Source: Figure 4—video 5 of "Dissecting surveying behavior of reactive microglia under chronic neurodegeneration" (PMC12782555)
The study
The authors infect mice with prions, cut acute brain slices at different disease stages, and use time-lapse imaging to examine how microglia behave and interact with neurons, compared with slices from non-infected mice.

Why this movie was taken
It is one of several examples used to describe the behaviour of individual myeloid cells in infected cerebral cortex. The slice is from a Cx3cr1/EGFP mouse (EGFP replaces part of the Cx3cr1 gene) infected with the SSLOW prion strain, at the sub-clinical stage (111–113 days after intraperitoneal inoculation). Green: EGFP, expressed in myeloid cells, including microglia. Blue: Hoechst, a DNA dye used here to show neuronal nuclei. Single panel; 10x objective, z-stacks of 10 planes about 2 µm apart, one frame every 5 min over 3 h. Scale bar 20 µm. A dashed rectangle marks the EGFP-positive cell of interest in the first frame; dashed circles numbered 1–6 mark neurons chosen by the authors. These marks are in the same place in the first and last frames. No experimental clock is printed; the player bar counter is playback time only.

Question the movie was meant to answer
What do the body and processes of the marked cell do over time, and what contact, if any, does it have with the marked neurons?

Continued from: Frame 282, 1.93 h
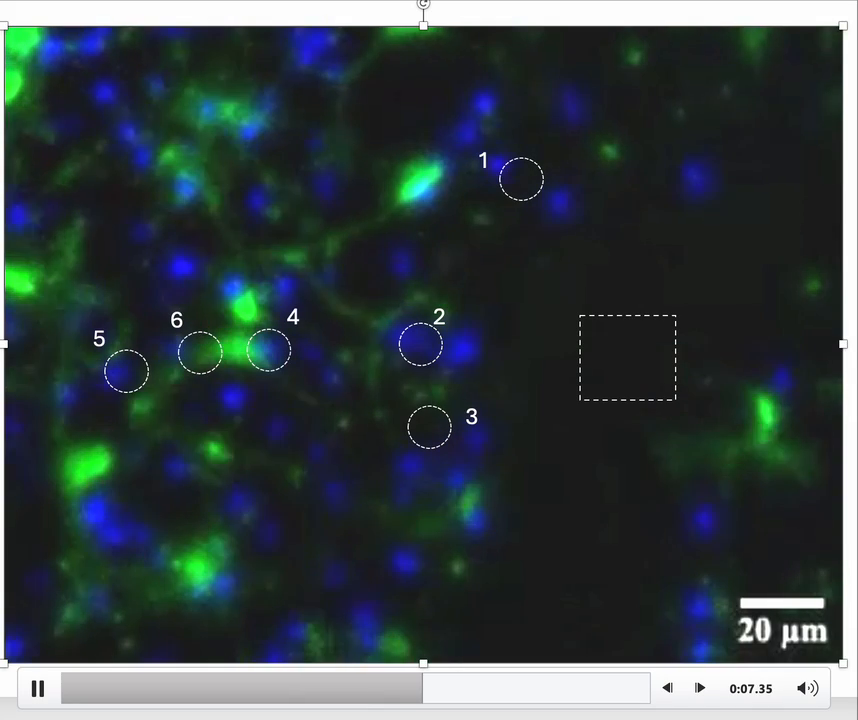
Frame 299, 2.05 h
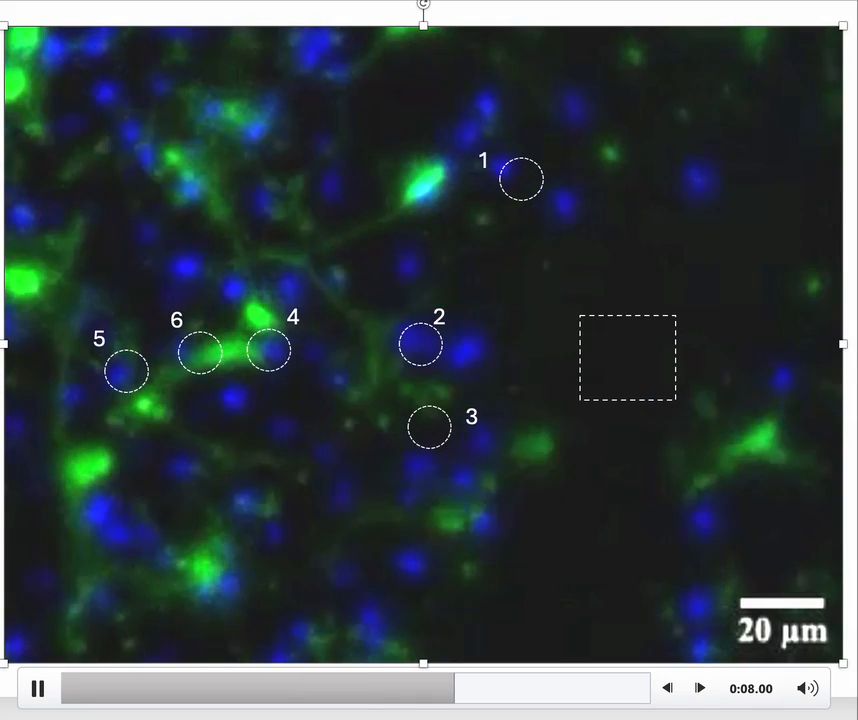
The marked cell is stretching past neuron 6 toward neuron 5, sending its front ahead while its body lags. In the first of two acquired frames, about 5 minutes apart, its body barely moves, but the lobe below neuron 5 brightens and a dim sheet spreads along that neuron's near side. In the second, that sheet shrinks and the body lengthens into a spindle across circle 6, reaching the nucleus of neuron 6 at the circle's far rim, with a clearer strand running to the lobe. This supports my reading of the lobe as its leading process. The bright mass advances only about 3 µm relative to nearby nuclei, so the front has probably anchored before the rear is pulled in. Over neuron 4, EGFP falls to about half, leaving its nucleus nearly clear and with no sign of engulfment.

The neighbor beside neuron 4 slides about 3 µm off an adjacent nucleus; its signal merges with the marked cell's in the first step and separates in the second, so the two may touch. Beyond the starting site, the migrating cell moves about 7 µm and spreads into a triangle. A dim rounded body newly visible beyond neuron 3 probably entered from another depth.

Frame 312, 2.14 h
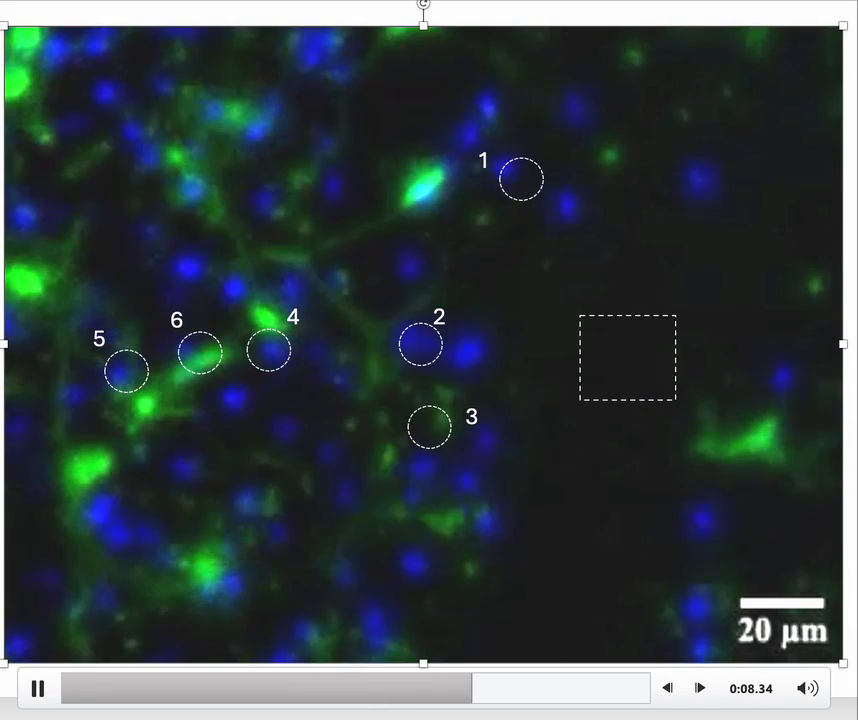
The marked cell now pulls in its rear and pours its contents toward the process it anchored below neuron 5. In one acquired frame, about 5 minutes, its rear edge leaves neuron 4 by about 8 µm and the dimming body shifts about 7–8 µm across circle 6, while nearby nuclei drift under 1 µm the other way. The front lobe stays in place but brightens and compacts, and the strand to it becomes broad and continuous. This strengthens my reading that the lobe belongs to this cell, with actomyosin probably driving cytoplasm forward along the process. Thin side extensions at the lobe suggest it is already probing new directions.

Neuron 4's nucleus remains, clear of the marked cell, so that contact has ended without engulfment. Neuron 6's nucleus, drifting into its circle, now lies against the cell's flank with only slight EGFP overlap, so contact there is beginning.

Beyond the starting site, the triangular migrating cell replaces its lower extensions with one broad lobe. The dim rounded body beyond neuron 3 disappears, again fitting movement through depth.

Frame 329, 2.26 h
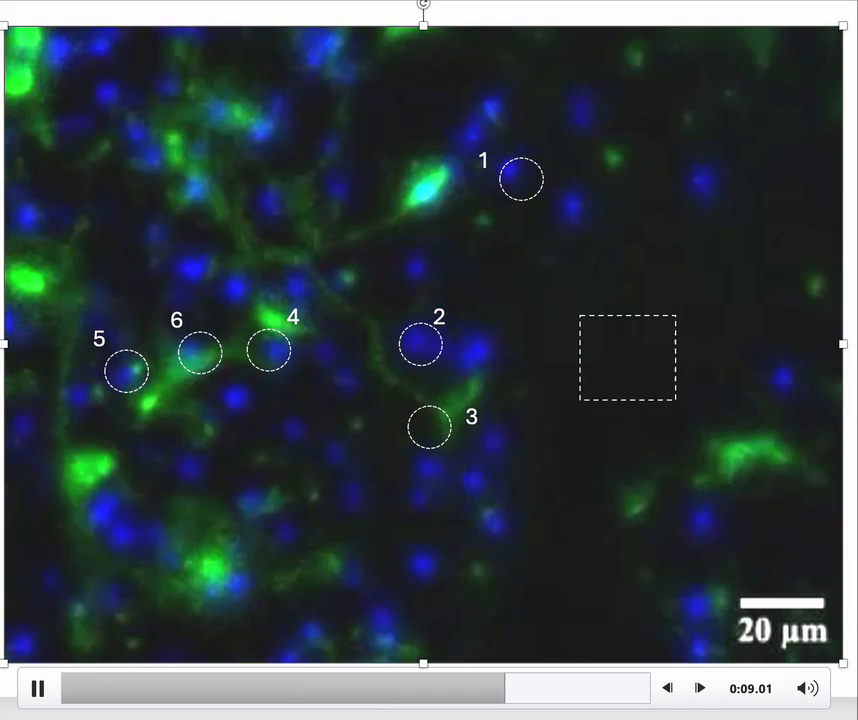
The marked cell spreads thin over neuron 6 while its front stays anchored below neuron 5, so its advance has slowed. Over two acquired frames, about 10 minutes, the lobe holds its place and narrows, and the mass over circle 6 first changes little, then dims and widens toward the lobe. EGFP over neuron 6's nucleus rises by more than half, with the nucleus still showing through, so this is its closest overlap with that neuron so far. A faint strand now runs back toward neuron 4, probably a rear tether, though it could be a process of the neighbor there. A small EGFP spot appears on neuron 5's near side; it may be a new probe from this cell, but no connection is visible.

Another cell's long process runs between circles 2 and 3, with a brighter patch at circle 3's rim. Both of those neurons have by now drifted out of their circles, away from this process, so it does not show a second cell sampling them. Below neuron 6, a rounded cell spreads a dim sheet about 20 µm wide while its body stays put, showing probing without migration. Beyond the starting site, the migrating cell contracts, then broadens into an arc.

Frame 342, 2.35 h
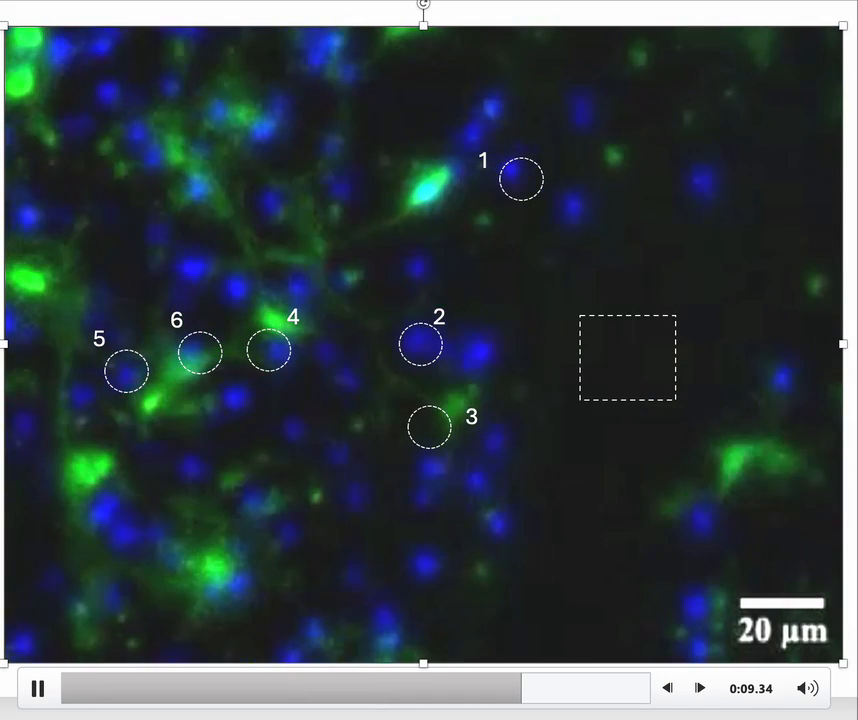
The marked cell holds its position between neurons 6 and 5 and probes sideways instead of advancing. Over one acquired frame, about 5 minutes, its front lobe and the thin mass over neuron 6 move no more than nearby nuclei, under 1 µm. A short side branch, roughly 10 µm long, becomes clearer from the lobe beneath neuron 6, directed back from the line of travel. The cell is probably testing a new direction with local actin assembly while the lobe stays anchored. The EGFP spot on neuron 5's near side disappears, so it marked at most a brief probe, and neuron 6's nucleus still shows through.

The long, thin process near circles 2 and 3 fades while the EGFP at circle 3 shortens into a blunt patch; retraction or a change in depth could explain both. Beyond the starting site, the arc-shaped cell gathers its bright mass at the end nearer circle 3 and projects a pointed extension there, probably repolarizing.

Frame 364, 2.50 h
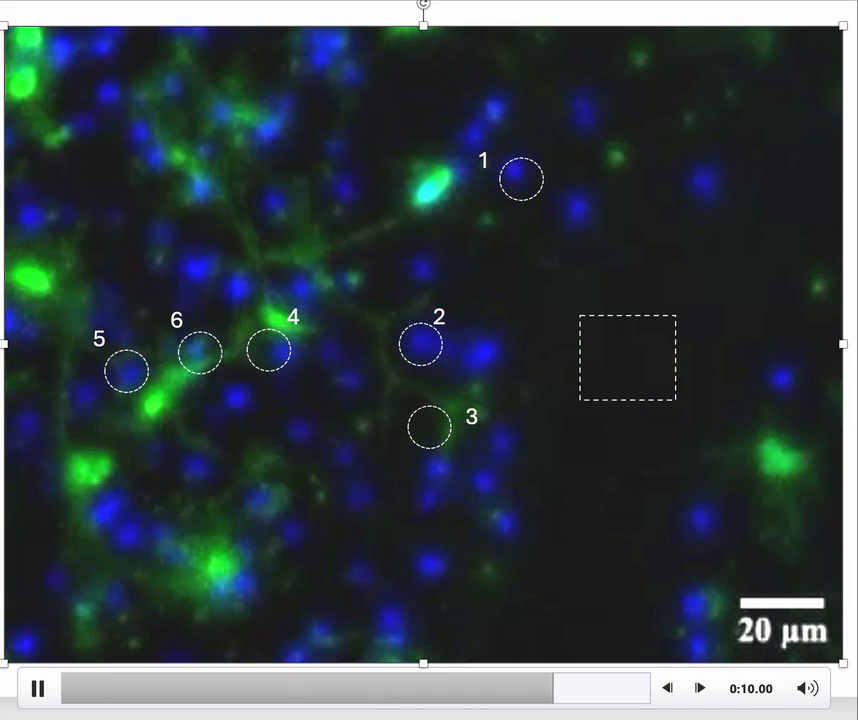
The marked cell tests a sideways route and then gathers its contents into the process it anchored below neuron 5, so the front lobe is becoming its main body. Over two acquired frames, about 10 minutes, the lobe shifts no more than a few micrometers. In the first, the side branch brightens and lengthens to roughly 20 µm, and EGFP tints an unnumbered nucleus at its tip, a possible touch. In the second, the broad branch is gone, that nucleus is clear again, and lobe and strand have merged into a compact rod pointing back to neuron 6. Only a thin, curved process remains on that side, so the probe was brief. EGFP over neuron 6 thins and its nucleus persists, again without engulfment; neuron 5 still shows no clear contact.

Beyond the starting site, the arc-shaped cell straightens, then contracts into a compact body about 10 µm farther from circle 3. Its repolarization in the other direction was therefore only a transient probe.

Thin branched processes near circle 2 become clearer while the patch at circle 3 fades, through remodelling or a change in depth.

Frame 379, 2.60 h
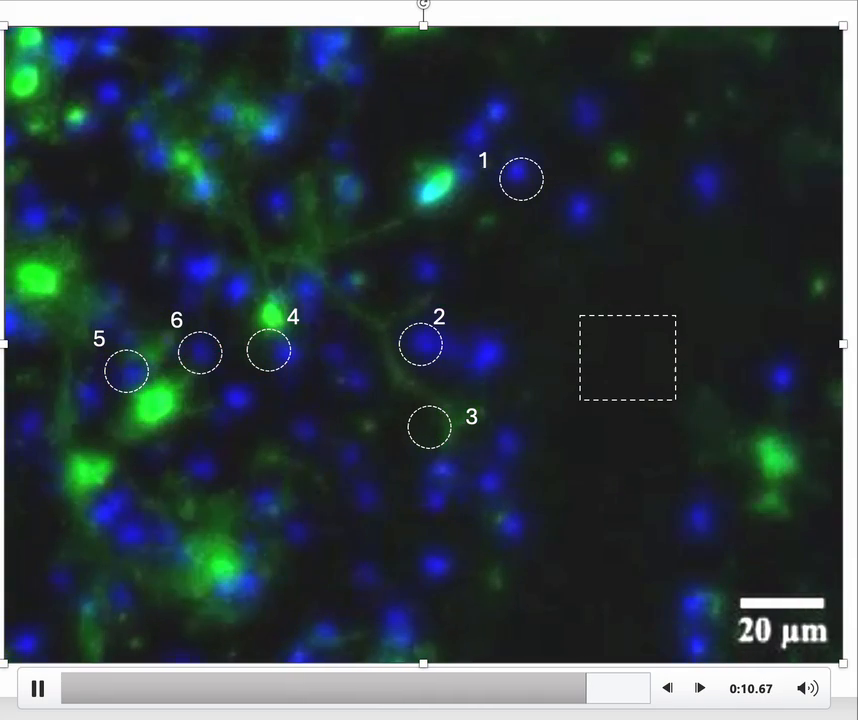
The marked cell finishes relocating its body past neuron 6 by pulling its rear into the anchored front. Over two acquired frames, about 10 minutes, the rod first thickens at the front and tapers to a narrow tail at neuron 6. That tail then disappears, leaving a bright, rounded body about 11 µm wide below and between neurons 5 and 6. The front barely moves, so this is contraction toward a fixed site, probably by actomyosin once the rear adhesions released. Neuron 6's nucleus persists, now free of EGFP, so this contact also ended without engulfment. A new dim protrusion reaches up beside neuron 5's rim, probably the cell's next probe, though lasting contact is not shown. The thin process on the opposite side remains faintly visible.

The neighbor at neuron 4 also rounds up, drawing slightly away from that neuron, while the strand toward neuron 6 fades. Beyond the starting site, the compact cell extends a lower lobe, and a dim patch appears on the side facing that site, possibly another of its sheets.

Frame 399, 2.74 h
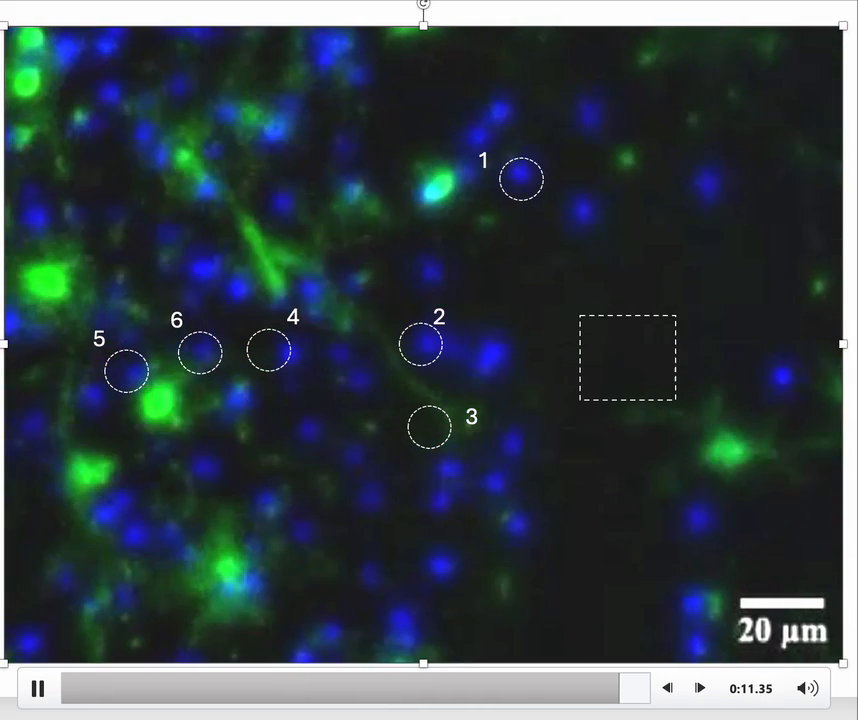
The marked cell stays anchored between neurons 5 and 6 and surveys with its processes. Over two acquired frames, about 10 minutes, its body compacts further but shifts no more than nearby nuclei, about 1 µm. The protrusion beside neuron 5 first narrows along the rim, with faint EGFP over part of the nucleus, then shortens and opens toward the gap with neuron 6. This was at most a brief touch, and both nuclei persist. By the end, EGFP tints an unnumbered nucleus on the opposite side, where the thin process pointed; contact is possible, but so is overlap in depth.

The neighbor at neuron 4 now leaves. Its body first tapers toward its thin process, then within about 5 minutes becomes a rod roughly 20 µm long along that line, its rear about 8 µm farther from neuron 4. Actomyosin probably squeezed the body into that preformed path.

Beyond the starting site, the migrating cell moves about 11 µm toward the earlier dim patch, mostly in the first step, supporting that patch as its leading sheet.

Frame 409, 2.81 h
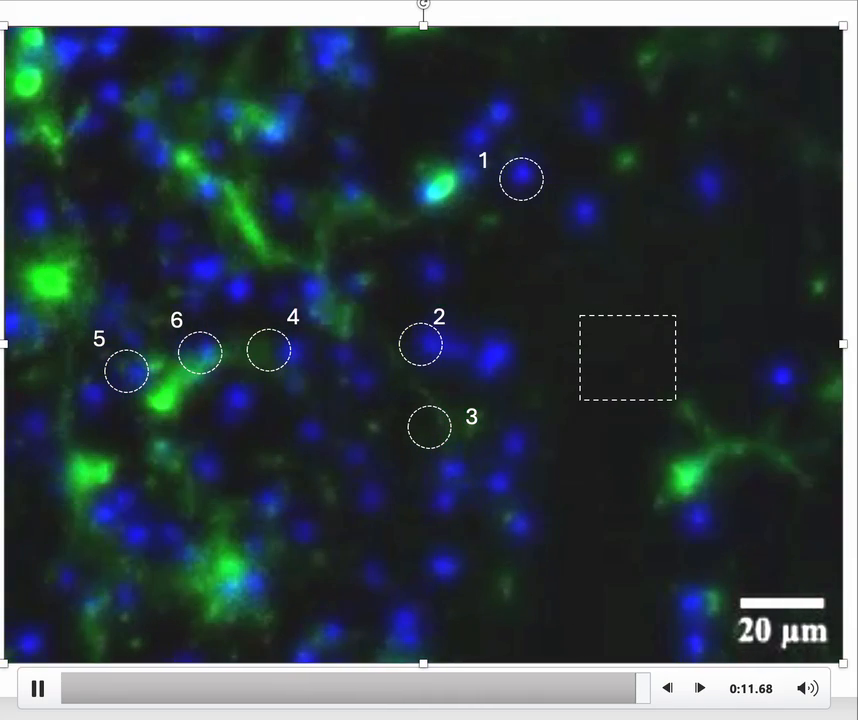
The marked cell turns back to neuron 6, sending out a broad process about 15 µm long while its body stays nearly in place. This took one acquired frame, about 5 minutes. The bright body narrows and shifts only 2–3 µm, so cytoplasm has probably flowed into an actin-driven extension. EGFP now overlaps neuron 6's nucleus again, and a faint band, perhaps a thin lamella, continues into circle 4 but stops short of neuron 4's nucleus, which has drifted to the far rim. Leaving neuron 6 was therefore not final: the cell revisits neurons, although overlap in depth remains possible. A small protrusion stays at neuron 5's rim. The process on the opposite side is gone and the unnumbered nucleus there is clear of EGFP, so any touch was brief.

The rod-shaped neighbor slides another 8–9 µm away from neuron 4 along its preformed path, leaving a thin tail. Beyond the starting site, the migrating cell advances about 12 µm, trailing a long, curved process that probably still adheres behind it.

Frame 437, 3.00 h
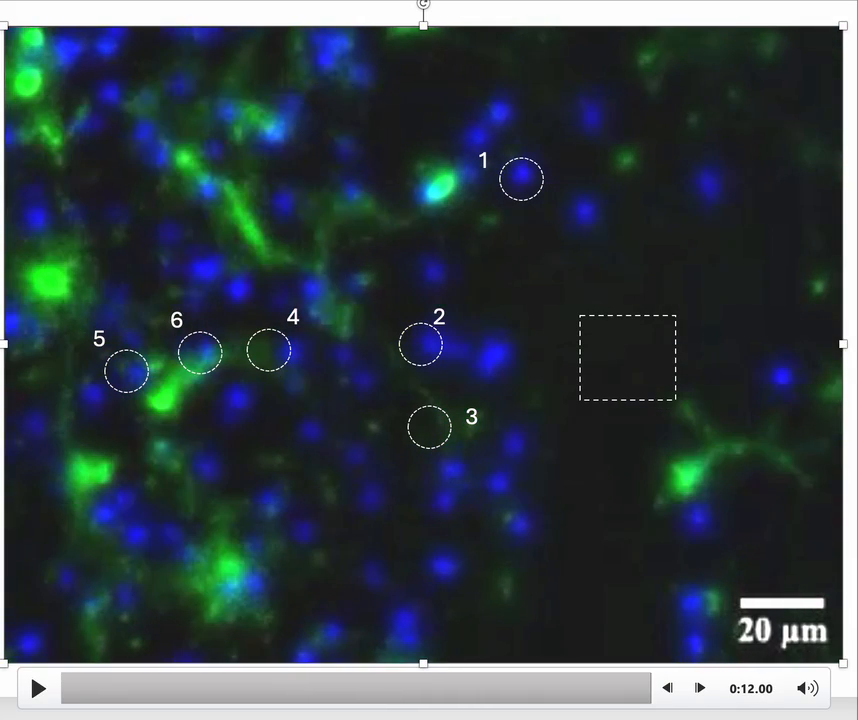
The marked cell shows no new behavior here: it, its neighbors and every nucleus stay identical while the player reaches its end and stops. This is almost certainly the last acquired image held on screen, so it does not show that the cell has settled on neuron 6.

The cell therefore ends about 110 µm from its starting site, with its body between neurons 5 and 6 and a broad process overlapping neuron 6. Over the whole recording it behaved as a mobile surveyor, alternating lamella-led runs with pauses to probe, probably touching several neurons for minutes at a time, staying longest at 4 and 6, and returning to neuron 6. No stable envelopment or engulfment was seen. The tissue itself drifted: the nuclei of neurons 1–3 now lie about 17–20 µm beyond their circles and neuron 4's lies at its rim, so the fixed circles fit each neuron best near the time of its visit. Followed through this drift, all six nuclei persist, so none was removed or visibly broken up after contact. Whether these visits help or harm neurons cannot be read from this movie.

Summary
Reactive microglia can relocate their bodies as well as survey with processes, and the marked cell does both. Times are movie labels; early ones run ahead of tissue time because the opening image is held. It reversed polarity by 0.56 h, spread a lamella and migrated, touching neuron 1 at about 0.84 h and sending its front to neuron 2 by 1.05 h. It released its tail by 1.18 h, then ran past neuron 2 to neuron 3 by 1.36 h at about 3 µm/min. It cupped neuron 4 at 1.78 h and left by 2.14 h. It then spread over neuron 6, pulled its body into an anchored front by 2.60 h, and reached back to neuron 6 at 2.81 h. It ended about 110 µm from its start, or about 120 µm relative to the tissue, which drifted the other way. In the non-infected slice, by contrast, microglial bodies largely kept their places. Actin extension and actomyosin contraction probably drive this cycle. The drift also means the fixed circles fit each neuron only near its visit: neurons 4–6 began outside their circles, and 1–3 left theirs. The nuclei now in circles 1 and 2 are different ones, but the original six can be followed and all persist.

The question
Partly answered. The movement is clear: the body leaves its box (0.00 versus 1.05 h), travels through the numbered group and stops between neurons 5 and 6 (3.00 h). Its processes alternate between leading lamellae, trailing tails and short probes. Contact is less certain. EGFP overlaps or closely borders the nuclei of neurons 1 (0.84 h), 2 (about 1.3 h), 3 (1.36 h), 4 (1.67–2.00 h), 6 (2.14–2.55 and 2.81 h) and, faintly, 5 (2.26 and 2.60–2.81 h). Visits to neurons 1–3 last about 5–10 minutes, those to 4 and 6 about 25–30 minutes. No engulfment or stable envelopment is seen, and the nuclei survive the recording, but overlap in depth cannot be excluded and nuclear persistence says nothing about function.

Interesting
1. The marked cell spreads or anchors a front before its body follows (1.18–1.36 h; 2.05–2.60 h). Adhesion may therefore set both its route and its pauses. The sequence is fairly certain, the mechanism a guess. Test with F-actin imaging, myosin II inhibition and integrin blockade.

2. A bright neighbor near neuron 1 closes on an adjacent Hoechst-stained nucleus, from about 11 to 3 µm between centers, and stays over it from about 1.7 to 3.00 h, so lasting body-to-body contact may coexist with roaming. The approach is clear; whether that nucleus is a neuron's is not, since microglial bodies in the non-infected slice also become Hoechst-bright over time. Test with a neuronal marker, membrane labels and confocal or electron microscopy.

3. Nuclei bordering the nucleus-poor region where the cell began approach each other, roughly halving that gap from about 80 to 40 µm. The slice may be deforming, which could alter apparent migration and microglial behavior. The displacement is fairly certain, its cause unknown. Test by tracking fiducial beads and nuclei in infected and control slices.

